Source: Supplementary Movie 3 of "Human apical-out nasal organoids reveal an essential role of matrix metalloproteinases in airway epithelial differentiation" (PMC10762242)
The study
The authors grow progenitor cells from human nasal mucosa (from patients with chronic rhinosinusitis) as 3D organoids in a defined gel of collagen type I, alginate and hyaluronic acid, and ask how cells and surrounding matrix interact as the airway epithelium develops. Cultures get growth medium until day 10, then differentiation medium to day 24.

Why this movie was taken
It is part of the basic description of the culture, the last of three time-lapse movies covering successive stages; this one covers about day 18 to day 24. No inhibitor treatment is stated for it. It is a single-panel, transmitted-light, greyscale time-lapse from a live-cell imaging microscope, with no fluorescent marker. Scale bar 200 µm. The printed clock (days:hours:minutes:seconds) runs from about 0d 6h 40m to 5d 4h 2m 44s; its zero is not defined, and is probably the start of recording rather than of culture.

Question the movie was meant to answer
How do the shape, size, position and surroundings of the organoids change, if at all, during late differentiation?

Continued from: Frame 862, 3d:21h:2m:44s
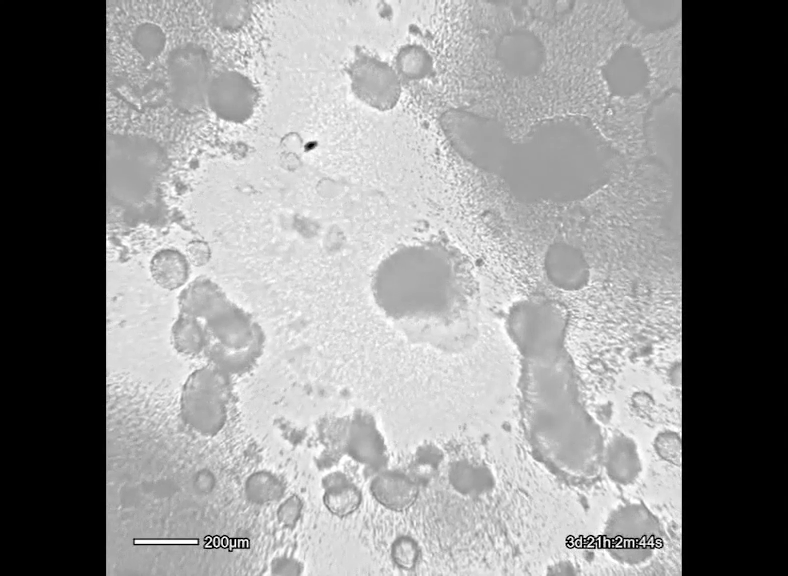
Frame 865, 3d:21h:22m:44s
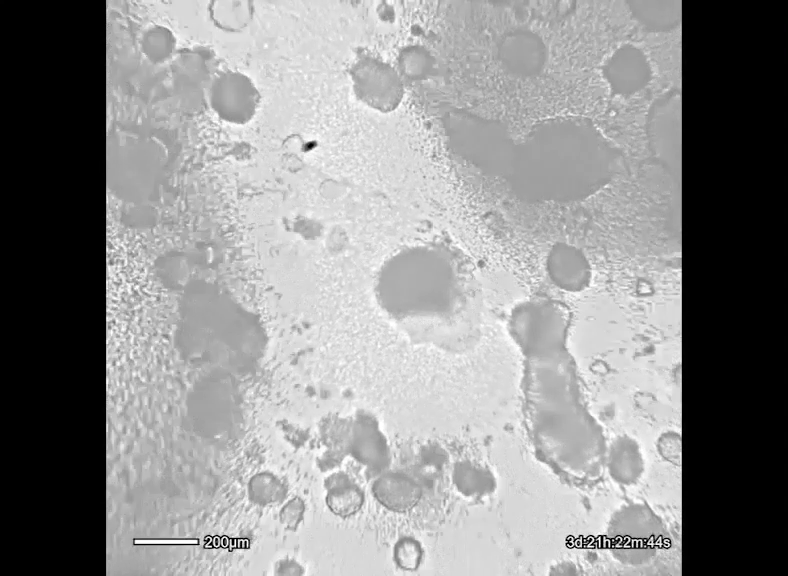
The organoids show no resolvable growth or fusion in these 20 minutes. Most shift about 6 to 10 µm, mainly in the usual direction, about three times what the recent pace predicts. A brief surge of the gel or a small stage movement would look the same.

The curved organoid in the trailing chain loses its bright crescent and internal boundaries in a single step as a broad blurred shade covers the chain and nearby cysts. Its outer outline stays in place, so this is masking rather than lumen collapse or fusion with the side cyst.

Elsewhere, a body at the field's edge that looked solid now shows a thin wall around a clear interior, while the bright-centred cyst beside the oval organoid turns grey without changing size. Epithelium is unlikely to fill and empty lumens that quickly and in opposite directions, so apparent density here is a poor guide to fluid content. That weakens my earlier reading of the crescent as a reshaping lumen, although its gradual spread still leaves that possible.

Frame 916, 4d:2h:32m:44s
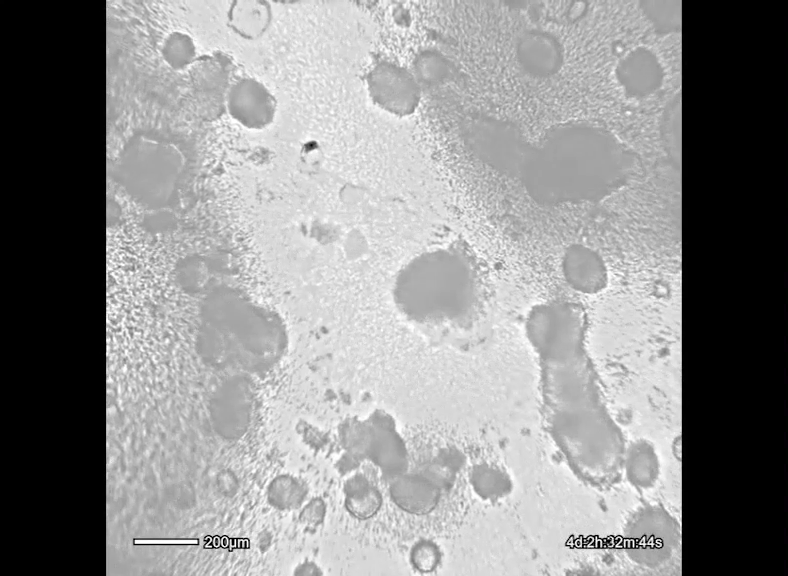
The organoids keep travelling as a linked population, and the gel is still contracting slowly. Trailing organoids advance about 60 to 65 µm in five hours, the central and tubular ones about 50 to 57 µm, and the leading ones nearer 40 µm; the field shortens by about 1% along the drift. Stage drift cannot produce that gradient. The higher average pace comes from the first hour or two, which carry about 20 µm in the first hour before movement falls back to 6 or 7 µm per hour, so it is a short surge and not a lasting acceleration.

The central organoid's pale envelope gradually narrows as its dense core extends downward and loses its flat edge, while small clumps appear along the rim. This could be epithelium drawing a thin margin inward and leaving shed cells or matrix debris; tilting or changing depth would look similar.

In the lower trailing cluster, grey material progressively covers the bright space between a dark body and the round cyst. Bridging is possible, but the cyst's outline remains, so overlap is equally plausible.

The curved organoid's internal boundaries partly return, supporting masking rather than lumen collapse. Its side cyst remains separately outlined, and the cyst beside the tubular organoid does not fuse.

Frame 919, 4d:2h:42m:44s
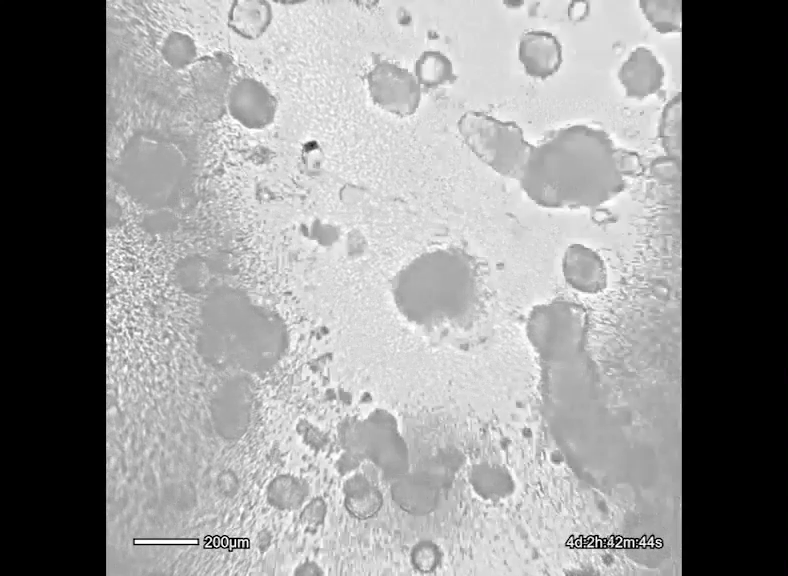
The organoids do not measurably grow, fuse or travel in these ten minutes; the central organoid keeps its dense core and ragged margin. What changes is how much tissue can be read: the blurred shade clears from the large irregular organoid and its neighbours and now masks the tubular organoid's far end and adjoining cyst.

The irregular organoid, the armed one followed since the first day, now shows two clear lobes: a dense main body joined through a waist to a paler arm with a sharp, thin contour and mottled interior. The arm is probably thinner epithelium around a lumen, while the body may be thicker or packed with cells or mucus. Their outlines run together and have held this layout for days, which fits one stable, continuous epithelium, whether it first arose by fusion or budding. Small cysts against its flank keep their own walls, so contact there is not resolved fusion.

The cyst beside the oval organoid regains its bright centre at unchanged size, confirming that its earlier greying was masking, not lumen filling.

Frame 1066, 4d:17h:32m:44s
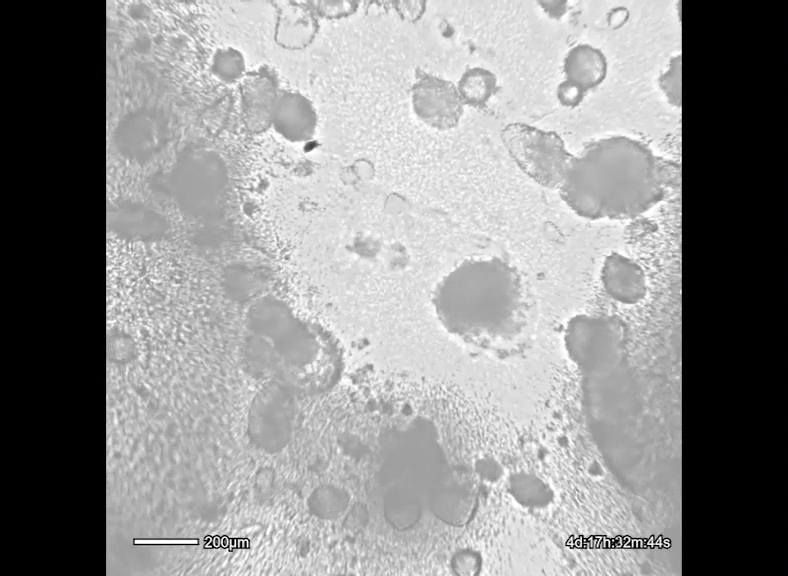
Not every organoid is tied to the shared drift: one small cyst, about 80 µm across, moves independently. It appears at the two-lobed irregular organoid's waist by 5 h, slips clear by 10 h, and touches a round cyst by about 16 h, having moved roughly 200 µm relative to the two-lobed organoid, across the general direction of travel. A bright-centred cyst of similar size slid under that organoid's opposite side about half a day earlier on much the same course, so this may be the same cyst passing beneath it. As it leaves, a short strand points back to the waist, so it may also have been tethered there. It may be migrating by traction or carried at a softer, fluid-filled depth. The waist stays intact, so passage above or below is likelier than budding. At 17 h both walls remain: docking, not fusion.

Most other organoids advance about 120 to 140 µm in 15 hours, the trailing ones farthest, and the field shortens by about 1.8% along the drift, so slow gel contraction continues.

In the lower trailing cluster, a grey shade spreads over the dark body and the spaces beside it, but the thin lower walls of both round cysts remain visible, so this is masking rather than fusion. The curved organoid in the trailing chain gains a mottled, bright crescent along its leading rim, which could be a lumen opening or a second layer sliding into focus.

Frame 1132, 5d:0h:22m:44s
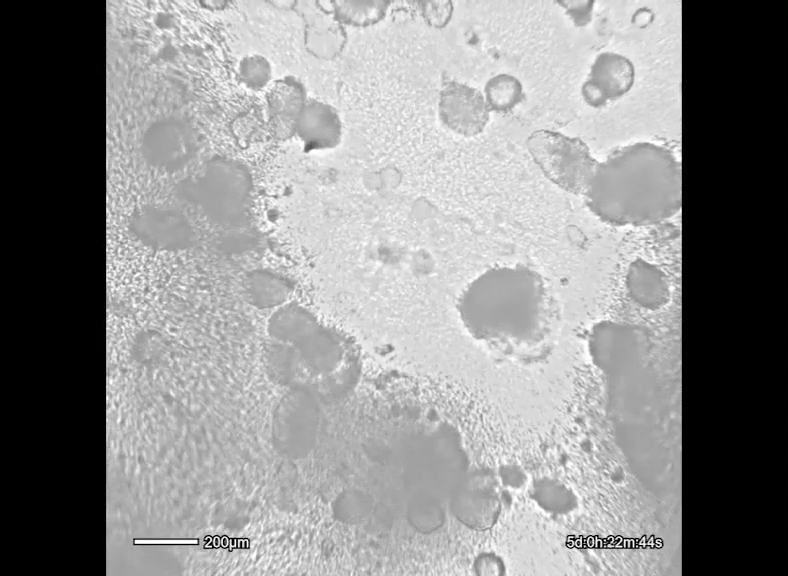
The organoids now travel almost as one sheet, slightly faster than before: most advance about 70 to 85 µm in just under seven hours. With so little spread, gel contraction is slight, about 0.5% in both directions. Most of the movement is therefore shared by the whole gel, as sliding of a loosely attached gel would produce. The dark spot stays put as an organoid passes it, but since the spot may lie in the light path it does not exclude some stage movement.

The small cyst that travelled independently presses deeper against its round partner, their centres closing from roughly 100 to 85 µm. Its wall survives, so this is tighter docking or overlap, perhaps early fusion. The neck of the two-lobed organoid persists, as expected for an established junction. In the lower trailing cluster the shade still hides the dark body, while both round cysts keep visible lower walls.

The central organoid's flat edge and broad pale rim return gradually, so I now read their earlier change as a shift in depth or focus rather than inward retraction. The bright crescent in the trailing organoid fades too, weakening the case for an opening lumen. The bright-centred cyst beside the oval organoid shows a wider clear interior at similar outer size: its wall may be thinning, or focus may have shifted.

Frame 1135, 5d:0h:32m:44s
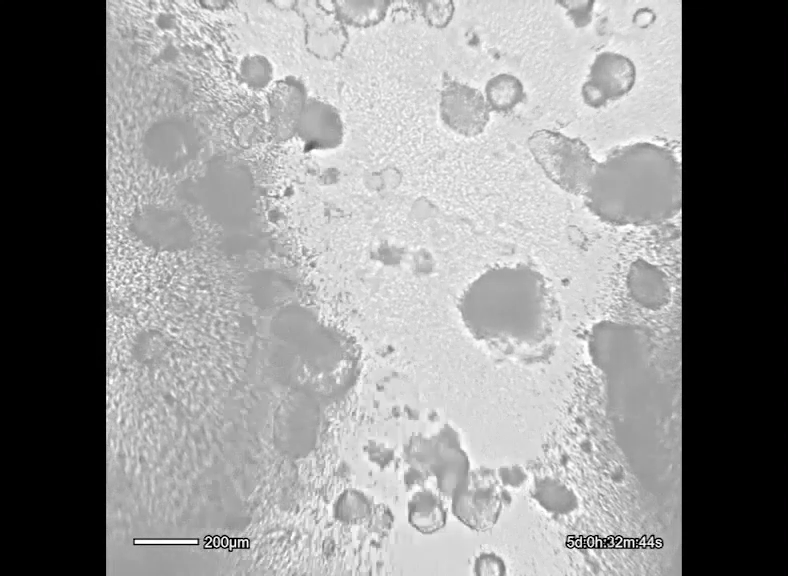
The organoids do not measurably grow, fuse or reshape in these ten minutes, and shifts of about 5 to 8 µm add a little to the slow drift. The blurred shade lifts from the lower trailing cluster in a single step, so its anatomy is revealed rather than newly built.

The cluster has not merged into one body. One round cyst, about 110 µm across, keeps its own thin wall, and a bright gap separates most of it from the dark body. The dark body does run as a curved band into the other cyst, so the neck first seen two days ago persists, consistent with a stable epithelial bridge.

The separate cyst has a clear crescent beneath a dense cap, perhaps a fluid-filled lumen with thicker epithelium, mucus or shed cells on one side, though an overlapping body could look similar. Ragged clumps nearby may be shed cells or matrix debris.

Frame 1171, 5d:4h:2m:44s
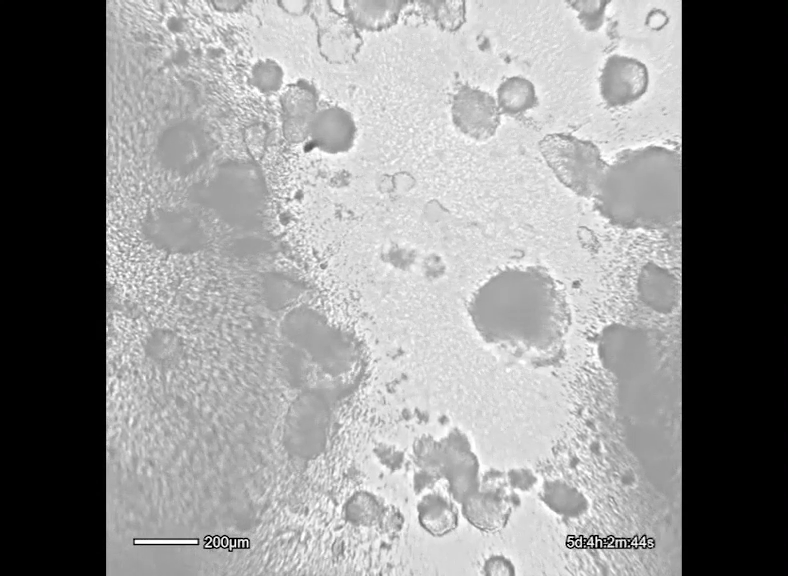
The small wandering cyst now appears to complete fusion with its round partner, the strongest case for merging in these last hours. The notch between them shallows by about 1h 40m on the clock. By 2h 20m the inner wall is no longer visible and the pair shares a teardrop outline, which then rounds to leave only a blunt corner. The product is about 150 µm across, close to what cysts of roughly 140 and 75 µm would give if volume is conserved. Epithelial walls probably joined and cortical tension then rounded them. The small cyst sliding behind its partner remains possible: other overlapping pairs in this gel shared an outline for hours and then came apart, and here less than two hours of a single outline are seen. A shared lumen is unproven.

Contact still does not guarantee fusion: the separate round cyst in the lower trailing cluster keeps its wall, while the curved neck beside it persists. The organoids otherwise advance together by about 30 to 45 µm in 3.5 hours, with only about 0.3% shortening in either direction. This fits a gel moving nearly as one piece while contracting very slowly.

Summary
Nasal basal progenitors have formed closed epithelial organoids that are coupled through a collagen-rich gel. Wall tension, fluid pressure and matrix resistance probably set their shape. In the first day or so (6h 40m to about 1d 10h) the population moved fast, roughly 20 to 37 µm per hour. Matrix specks moved too, trailing organoids gained on leading ones, and the field shortened by about 10% along the direction of travel, which suggests a contracting, sliding gel. Meanwhile two pairs of cysts seemed to merge and round up (14 to 21 h, and 1d 1h to 1d 8h), and the lobed organoid shortened its arm and smoothed its neck.

From about 1d 13h most outlines held while drift slowed, later mostly 7 to 13 µm per hour with short surges. Contraction weakened to roughly 0.1 to 0.2% per hour but never clearly stopped. Contacts kept forming and loosening. Two apparent fusions came apart again, but a wandering cyst probably merged with its partner by 5d 4h. Most large bodies showed no clear growth. Many apparent changes in density came from focus or a passing blurred shade, so they say little about lumens.

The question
The movie answers this partly. Position changes most clearly: 6h 40m to 21h 12m shows rapid collective travel, and every later interval of hours shows slower drift. Some stage movement cannot be excluded, but it cannot make the speed gradient. Shape changes locally, through early smoothing of the lobed organoid (to 1d 10h) and probable fusions (14 to 21 h, 1d 1h to 1d 8h, and before 5d 4h), while established large forms mostly persist. Size shows no consistent growth; individual products enlarge when cysts appear to merge, but changing focus and organoids leaving the field prevent a population measurement. Surroundings are the weakest part: closing gaps show gel deformation, and strands stretch beside one organoid on the first day, but fibres are not resolved and streaky texture is partly optical. Cell traction, digestion and detachment cannot be separated. Airway organoids elsewhere can face their beating cilia outward [PMC11714201], and cilia could help move organoids, but they do not readily explain why matrix specks move the same way.

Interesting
Contact does not reliably lead to fusion. An oval organoid and a clear-centred cyst keep touching, about 120 to 140 µm centre to centre, from 1d 20h to 5d 4h, although that cyst itself formed by an apparent fusion within hours (1d 1h to 1d 8h). A matrix or basement-membrane barrier may decide. I am fairly sure of the persistent pair, less sure of the fusions, since two other pairs shared an outline and then separated (by 2d 23h, and 3d 1h to 3d 16h). Confocal imaging of differently labelled organoids with laminin and ZO-1 would test it.

The early travel has a speed gradient that weakens but persists. Cells may contract a gel until it stiffens or detaches. I am confident of the gradient, not the cause. Embedded beads, cell-free gels, and myosin or protease inhibition would separate traction, digestion and passive sliding.

One small cyst crosses the general direction of travel by roughly 200 µm (4d 2h to 4d 17h) before probably fusing. It may be the pale cyst that left an oval neighbour and slid under the same large organoid a day earlier. It might migrate actively or float at a softer depth. I am moderately sure of the path, and only guess that the two are one cyst. Three-dimensional tracking with labelled collagen would show whether it pulls on matrix.

